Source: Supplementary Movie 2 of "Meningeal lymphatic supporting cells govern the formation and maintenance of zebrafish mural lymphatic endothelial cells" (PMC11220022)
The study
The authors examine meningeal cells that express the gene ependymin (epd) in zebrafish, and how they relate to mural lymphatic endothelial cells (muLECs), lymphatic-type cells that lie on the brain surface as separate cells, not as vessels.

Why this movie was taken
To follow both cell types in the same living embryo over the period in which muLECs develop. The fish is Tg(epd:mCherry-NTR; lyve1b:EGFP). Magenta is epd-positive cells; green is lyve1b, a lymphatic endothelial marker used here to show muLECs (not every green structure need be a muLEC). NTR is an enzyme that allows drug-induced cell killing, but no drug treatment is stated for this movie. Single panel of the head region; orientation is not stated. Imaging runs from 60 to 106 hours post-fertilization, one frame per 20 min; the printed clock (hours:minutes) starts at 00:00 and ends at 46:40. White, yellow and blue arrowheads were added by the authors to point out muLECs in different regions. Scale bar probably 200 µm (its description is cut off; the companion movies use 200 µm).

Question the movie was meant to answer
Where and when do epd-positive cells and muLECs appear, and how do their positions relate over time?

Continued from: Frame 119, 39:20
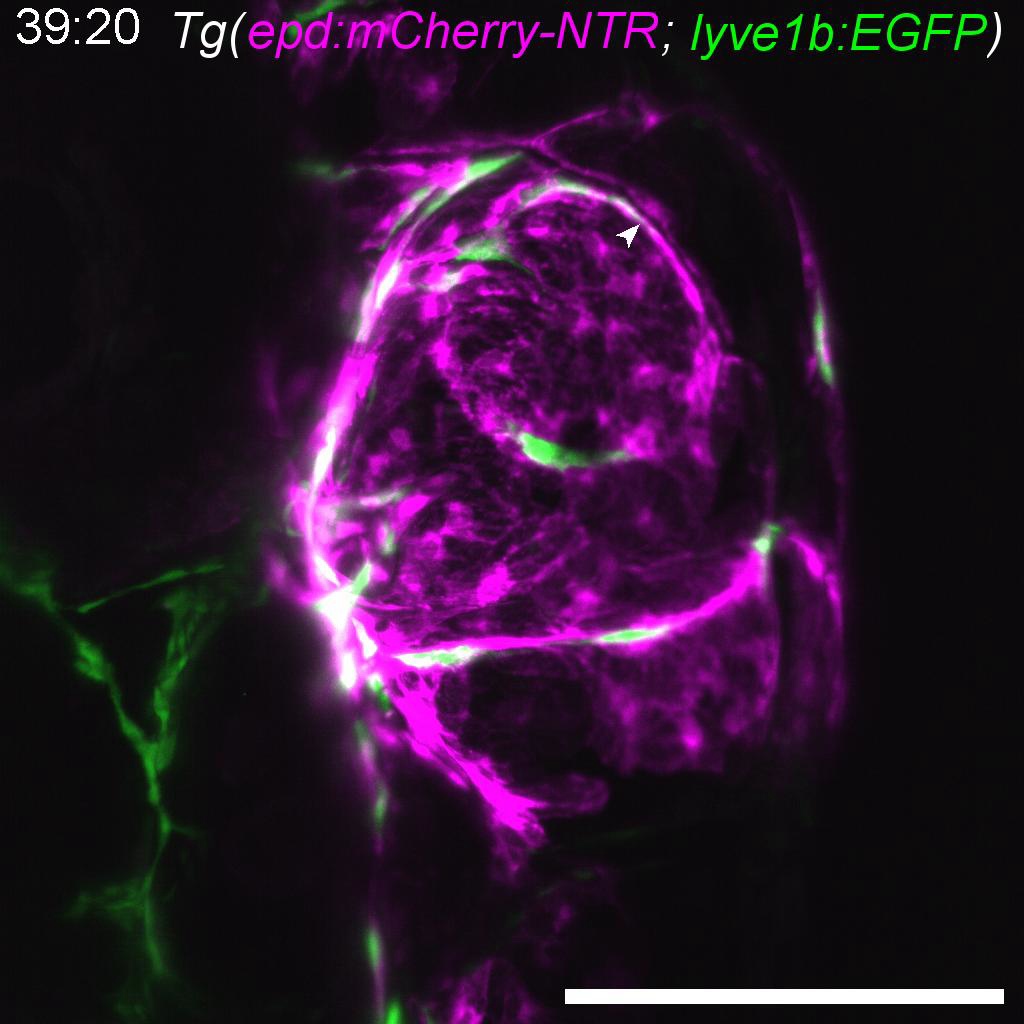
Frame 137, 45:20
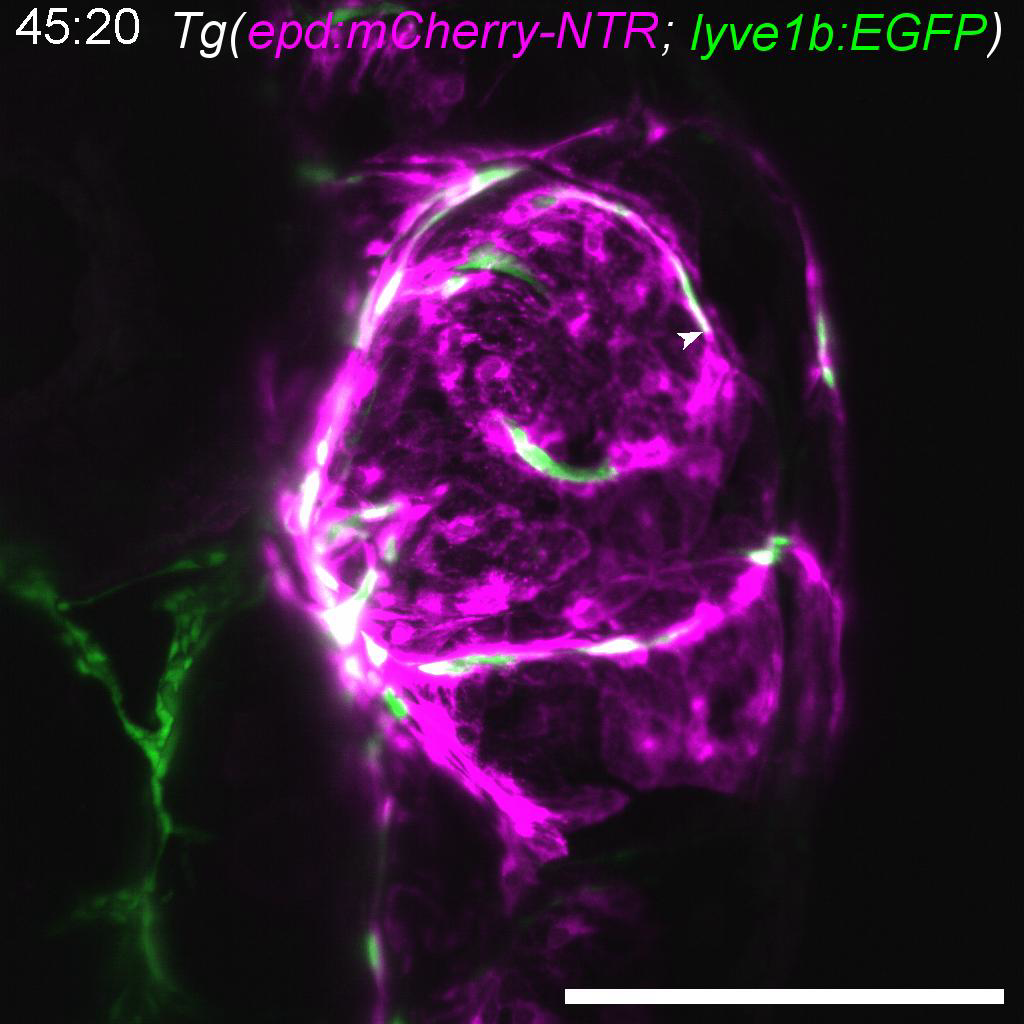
The tectal muLEC divides. At 41:20 it still has its process; at 41:40 it is a bright ball without processes; at 42:00 two bodies appear, joined by a narrow bridge, and by 42:20-42:40 they lie well apart on the contour. Rounding and splitting within about 40 minutes repeats what the first transverse-band muLEC did, so pinching of one cell is unlikely. The two stretch into a nearly continuous arc by 43:20. Neighbouring *epd* cells brighten at its inner end.

The rim muLEC resumes its migration, so its earlier stall was a pause, not settling. Its tip gains little until 41:20, and at 42:20 a compact, bright *lyve1b*-positive body appears near the front, perhaps another division, though no clean split is visible. The tip then surges, fastest until about 44:20, ending roughly 45-55 µm farther on (if the bar is 200 µm). *epd* cells already lined this stretch at 39:20, so the track was available throughout the pause; the trigger probably lies in the muLEC or a changing local signal.

The transverse-band muLECs keep their positions; the lateral one forms a brief bulb at 44:20 but does not advance, supporting settlement there.

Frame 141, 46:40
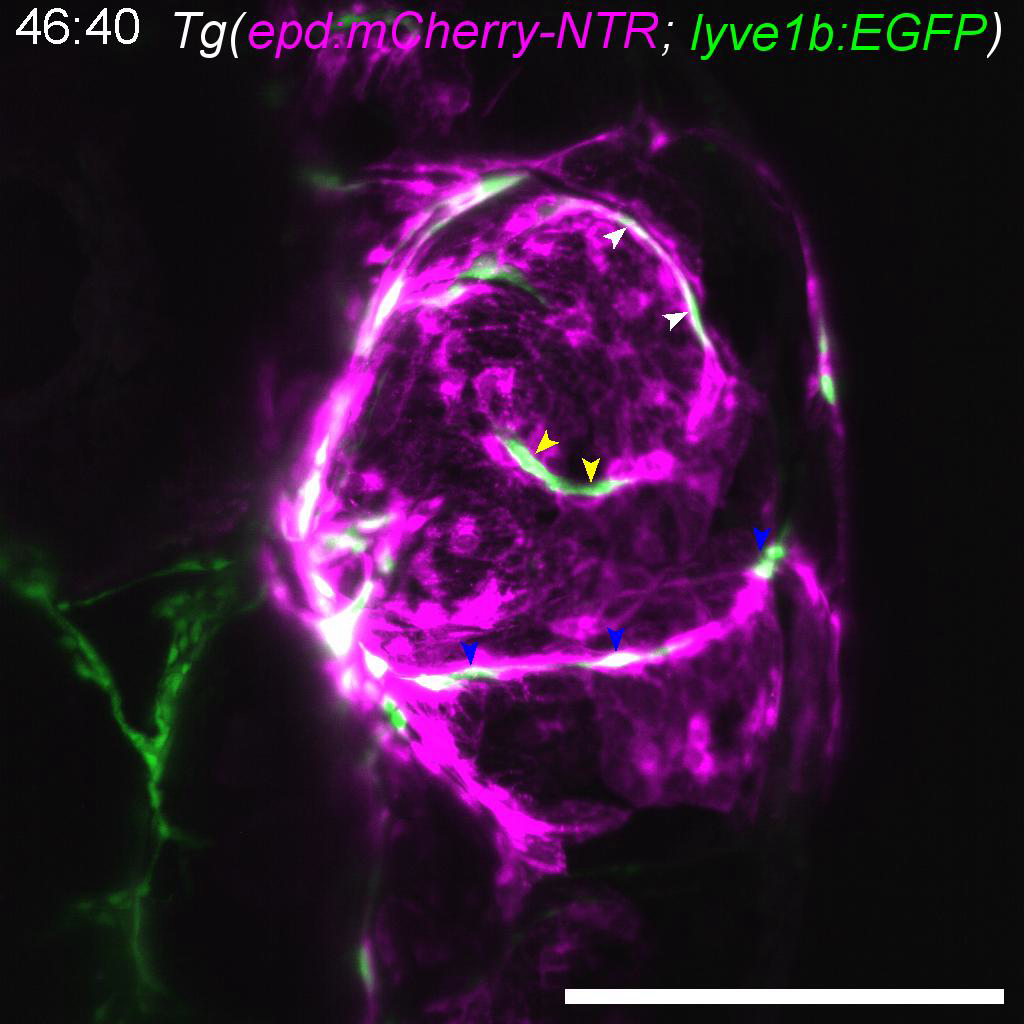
By 106 hpf the muLECs have largely stopped advancing and stay spread along all three *epd*-lined routes. On the tectal rim the surge ends: the tip gains only a few micrometres beyond the general tissue shift and stops near a dense *epd* cluster. Contact with that cluster could be slowing it, but earlier stalls on open track mean this may be another pause.

On the inner tectal contour, the *lyve1b* arc stays nearly continuous and its end just reaches neighbouring *epd* cells. The authors mark two muLECs there, as expected after the division. They also mark two on the rim and three in the transverse band, where all three hold their spacing.

On every route, *epd* cells preceded muLECs by hours, yet much of the *epd*-covered dome remains without them. *epd* cells may therefore provide a permissive surface or signal, with other cues, possibly including the mesencephalic vein, selecting the paths. The authors' companion movie tests need: after drug-induced killing of *epd* cells in the same line, *lyve1b*-positive cells stay bunched at the brain's edge, apart from a short extension along the rim, and do not reach the transverse band or dome.

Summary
The forming meninges build an *epd*-positive cell layer, a barrier-like population related to fibroblasts in other work [PMC12047863], and muLECs later migrate through parts of it. At 60 hpf (00:00), *epd* cells already line the edge of the probable tectum and the transverse band below it. They then form a broader network over the dome and hindbrain, through spreading, new expression and probably cell division.

muLECs emerge from *lyve1b*-positive cells at the brain's edge, extending processes, compacting and bringing cell bodies forward. They first reach over the tectum at about 03:00 and take its rim by 10:00. A cell probes the transverse band from about 11:00 and enters it at 18:20-20:00, and another takes an inner tectal contour from about 29:00. The band muLEC divides at 24:00-24:40 and the tectal one at 41:40-42:20. With a later recruit, three muLECs occupy the band by 39:20, while the rim muLEC surges again after 42:20. By 46:40, advance has largely stopped. muLEC development needs Vegfc signalling in earlier work [PMC8067019], but the movie does not show the signal.

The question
The movie answers this partly. Order and position are clear: along each route, *epd* cells precede muLECs by hours. At 00:00 *epd* cells line the band without recognisable muLECs; at 10:00 the rim process follows an *epd* strand. By 27:20 muLECs are in the band and *epd* cells mark the still-empty tectal contour, which a muLEC occupies by 39:20. At 46:40 all seven author-marked muLECs lie along *epd*-positive tracks. The match is not perfect: the band leader's last stretch ran 10-15 µm off the brightest *epd* line.

The onset of *epd* expression is not captured, because it predates imaging, and overlap in this view cannot prove contact. This movie alone cannot show dependence. In the authors' companion movie, killing *epd* cells leaves *lyve1b*-positive cells bunched at the brain's edge, which supports a requirement, although damage from the dying tissue could contribute.

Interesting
1. The first band muLEC forks at 16:00-18:00, one branch in line with the probable mesencephalic vein and one on the *epd* band, and keeps the *epd* branch; the later leader drifts back toward the vein's line. muLECs also stall on open *epd* track. *epd* cells may permit migration while vein or ligand sets route and timing. I am confident of the pattern but not the cause. A *vegfc* reporter and a vessel marker, with local ablation of *epd* cells or of the vein, would test it.

2. Two muLECs round up and split on their routes, and the band daughters move apart before holding 65-80 µm spacing (if the bar is 200 µm). Earlier work credits recruitment for the later rise in muLEC number [PMC8067019]; here both recruitment and division contribute. The splits are clear; repulsion as the cause of spacing is a guess from three cells. A nuclear reporter, then ablation of the middle cell, would test both.

3. *epd* cells flash intensely bright and compact for under an hour; the hindbrain one (27:00-27:20) is followed by two *epd* cells in its place. Division is most likely, and death is less likely because local fluorescence persists. A chromatin reporter, a cell-death marker and faster imaging would settle it.

